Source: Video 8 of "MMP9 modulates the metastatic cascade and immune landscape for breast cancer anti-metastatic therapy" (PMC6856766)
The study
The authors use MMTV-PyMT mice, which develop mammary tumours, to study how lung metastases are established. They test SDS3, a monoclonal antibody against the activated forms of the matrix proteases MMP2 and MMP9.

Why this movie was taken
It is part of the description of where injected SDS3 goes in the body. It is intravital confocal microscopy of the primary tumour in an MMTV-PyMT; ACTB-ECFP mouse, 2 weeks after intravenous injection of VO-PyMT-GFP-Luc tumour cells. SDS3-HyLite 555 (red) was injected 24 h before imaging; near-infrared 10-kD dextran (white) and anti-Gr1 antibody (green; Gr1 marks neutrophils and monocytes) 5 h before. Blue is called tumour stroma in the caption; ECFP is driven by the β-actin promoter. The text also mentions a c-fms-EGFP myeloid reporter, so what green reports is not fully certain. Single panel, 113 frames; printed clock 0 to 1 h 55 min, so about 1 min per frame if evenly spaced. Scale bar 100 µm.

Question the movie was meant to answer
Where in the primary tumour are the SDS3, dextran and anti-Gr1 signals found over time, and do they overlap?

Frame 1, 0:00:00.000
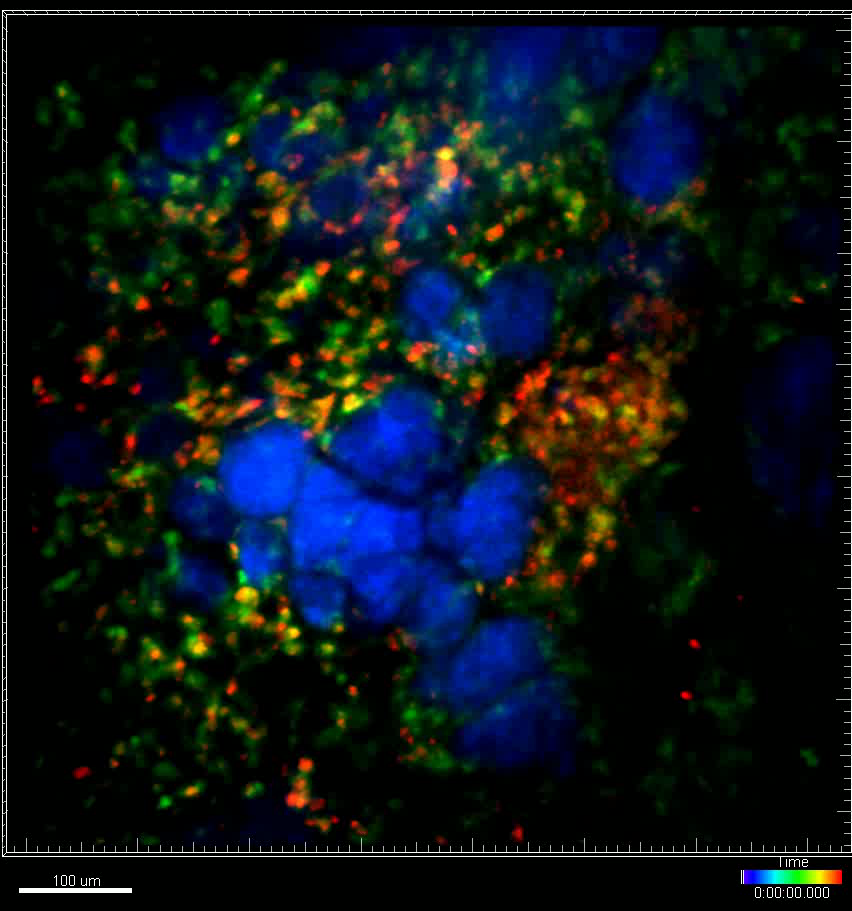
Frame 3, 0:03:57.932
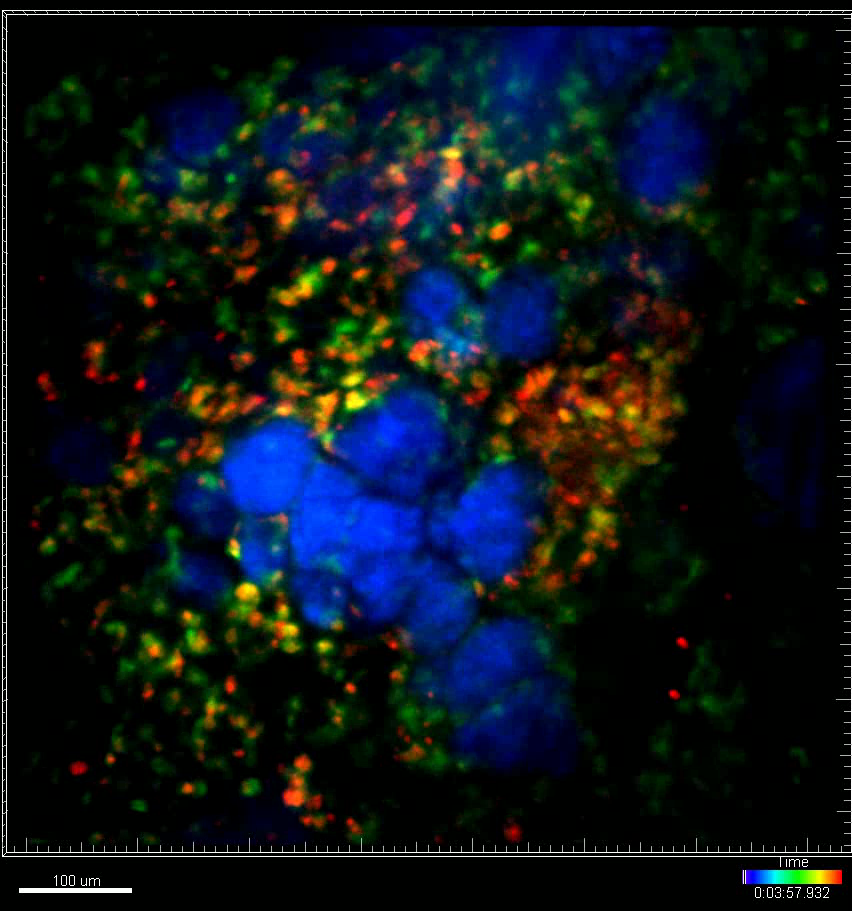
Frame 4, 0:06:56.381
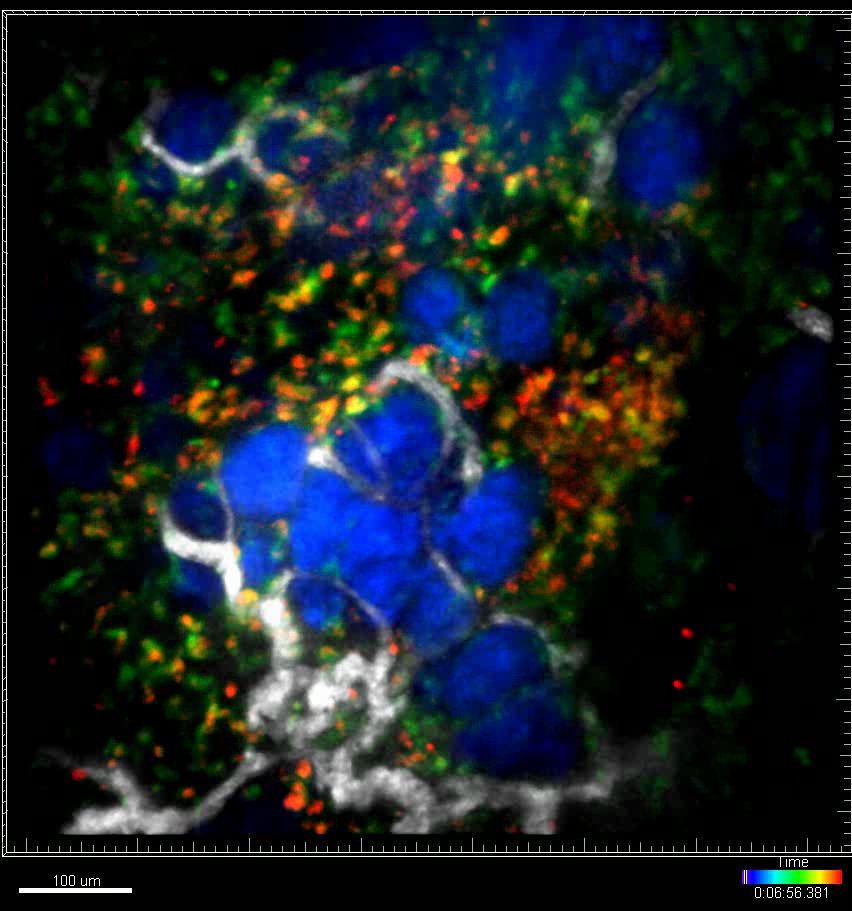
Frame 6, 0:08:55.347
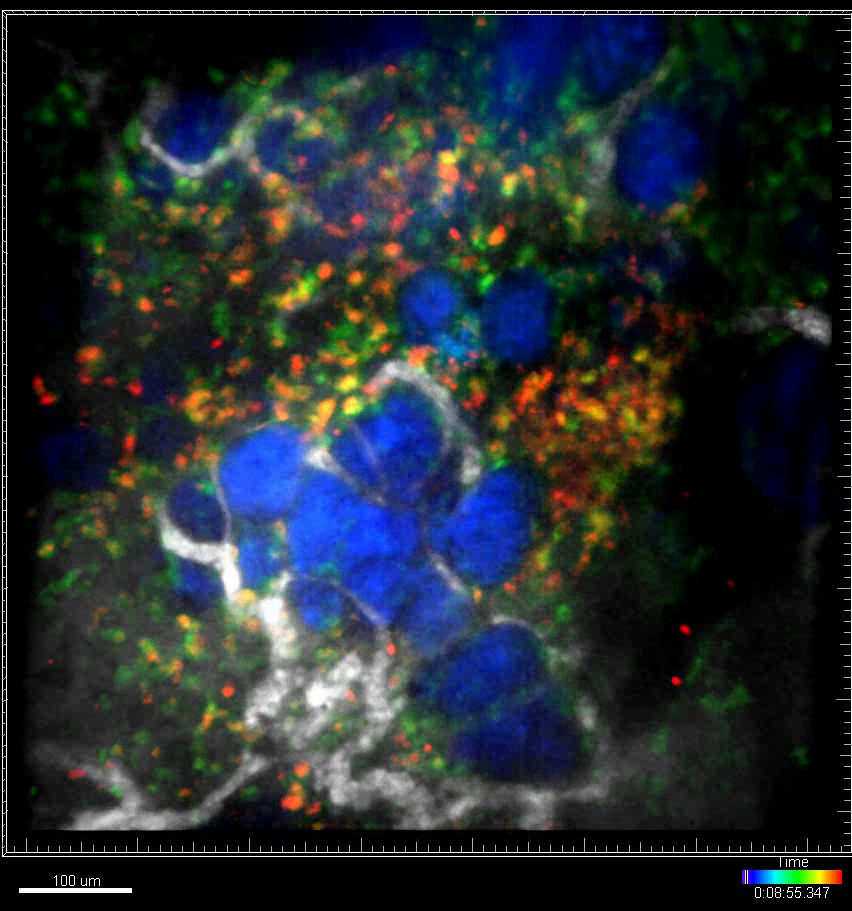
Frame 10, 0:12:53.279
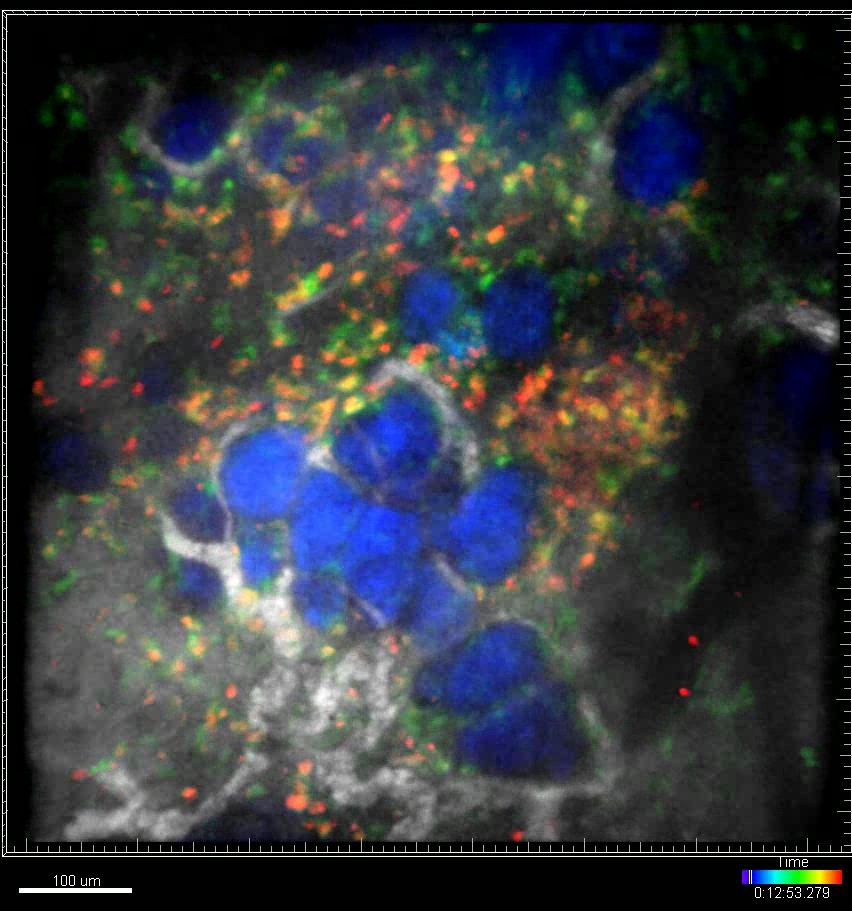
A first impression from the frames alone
SDS3 and dextran are retained most strongly in different regions. The brightest late dextran cells lie below the central ECFP bodies, where few SDS3 spots existed even before dextran arrived, so haze does not hide SDS3 there. SDS3 is concentrated above the cluster and in the dense patch, where dextran spots are dimmer. General uptake of any circulating probe would predict a closer match. Local active MMP2/9, different phagocyte types, or different vessel access 24 h earlier could each explain it. A 10-kD dextran and an antibody also differ in size and circulation time, so some mismatch is expected.

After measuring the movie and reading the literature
Two tumour tracers brightest in different places
In one mouse tumour field an antibody given a day earlier and a sugar tracer given during filming were brightest in different areas, yet within each area they tended to mark the same places; why the areas differ is untested, and uneven blood delivery is only the likeliest reason.

No available file tests the cause: there is no isotype control in primary tumour, no co-injected antibody-sized dextran, no vessel map from the day before and no second field. What follows is one field of one tumour.

Two tracers were compared: SDS3, an antibody given a day earlier, and a 10-kD dextran. The dextran was not given 5 h before, as captioned. It fills vessels at about 7 min, turns to haze, then remains in cell-sized spots.

The reader's main point is real in the pixels. Before dextran arrived, mean SDS3 was 10 below the ECFP bodies, 19 upper-left and 55 in the dense patch; late dextran was 52, 14 and 27. The supporting detail is weaker. There were 62 SDS3 peaks below and 70 upper-left, of similar height; only the far left flank is poor. The late 'white without red' look is partly rendering: white is blended so that colour beneath it shrinks by up to 86% within one frame interval.

The inference that general uptake would predict a closer match is weakened. Inside the lower-left (53 tiles) the probes correlate at +0.85 and in the rest (118 tiles) at +0.63; pooling lowers this to +0.34. In each territory the tracers tend to mark the same places, and a step in scale separates territories. That step lies where the dextran-carrying vessel tangle is. Pooled, dextran per SDS3 falls from 3.5 beside filled vessels to 0.67 beyond 150 um. In Video 7, leaking antibody shows no steady fall with distance after 5-6 h; others found near-uniform antibody at 24 h at high dose. I favour delivery and timing, at about 0.5.

Several measurements go against it. Inside either territory the ratio follows neither vessel distance nor haze, and SDS3 tracks haze there. Haze differs too little to give the whole ratio. In Video 1, 24-h SDS3 does decline away from vessels. After correcting the blend, about 35 of 147 dextran spots below carry SDS3, against about 53 of 68 upper-left: a different phagocyte type, or weak cells made visible by more dextran. The patch has most SDS3 per green signal (1.85), compatible with local active MMP.

The paper prints stills of this movie (Fig S3B), says some SDS3 cells also took up dextran and admits some nonspecific uptake, but compares no regions. Similar delivery effects are known. The practical message is small: SDS3 brightness in this field should not be read as an MMP map without an isotype control.

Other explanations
1. Different phagocyte types, with a dextran-avid, SDS3-poor group near the vessel tangle (about 0.2). For: about 112 of 147 dextran spots below lack SDS3 after blend correction, against about 15 of 68 upper-left. Against: both probes correlate at +0.85 in that very region (53 tiles); SDS3 per green is similar below and upper-left (0.61, 0.77); more dextran also makes weak cells visible. Needed test, not available: CD206/F4/80 stain.
2. Local active MMP2/9 concentrates SDS3, above all in the patch (about 0.1). For: SDS3/green 1.85 in the patch against 1.13 above, 0.77 upper-left, 0.61 below, 0.45 top-right; isotype-controlled label in lung myeloid cells (Fig 3C). Against: the authors concede some Fc or opsonised uptake. Needed test, not available: isotype and active-MMP map in primary tumour.
3. Display alone: blending, saturation, projection depth (about 0.1). For: blending hides up to 86% of red under bright white. Against: the frame 1-3 SDS3 map precedes dextran and still ranks regions differently. Depth cannot be excluded in a projection.
4. Cell migration, bleaching or SDS3 loss between frames 3 and 113: blend-corrected mean SDS3 falls by 38-64% (below 12.4 to 4.7, upper-left 21.9 to 11.5, patch 54.7 to 34.0), most where white is brightest, so correction may be incomplete there. It weakens late co-label values, not the frame 1-3 map.
About 0.1 is left for causes not listed.

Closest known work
PMC6856766 (opened, source): SDS3/dextran overlap in some cells; no regional comparison.
PMC2889896 (opened), nearest: in xenografts, antibody is perivascular early and roughly uniform at 24 h at higher doses, heterogeneous at low dose. Same: antibody pattern depends on time and vessel distance. Differs: tumour-cell receptor target, no dextran, no phagocytes.
PMC4711745 (opened): nanoparticles pass from vessels into perivascular host cells in 1-3 h; macrophages take up most per cell by 24 h. Same: fast perivascular uptake. Differs: particle, tumour, no two-probe regional comparison.
PMC9800720 (opened): size and avidity change how anti-CD206 nanobodies reach tumour macrophages. Differs: specific ligand.
Egeblad et al 2008, cited by the source: not found, not opened, a lead only.
Left as new: only the measured two-probe mismatch between territories, with a match inside each, in this one field.

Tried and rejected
Late red excess as a measure of SDS3 below the cluster: rejected, white suppresses it; clipping at 255 does not fit the loss, screen blending fits better. A smooth vessel-distance law for the ratio: holds pooled, fails inside territories. 'SDS3 does not follow haze': true only pooled (0.07-0.18), false inside territories (+0.48, +0.38). Drift: shifts up to about 7 px, corrected. V1: SDS3 declines from vessels, which goes against vessel-independent antibody at 24 h; its late dextran-red correlation (+0.43) is unreliable because of bleed-through and dependent pixels. First distance script failed on syntax, rerun.

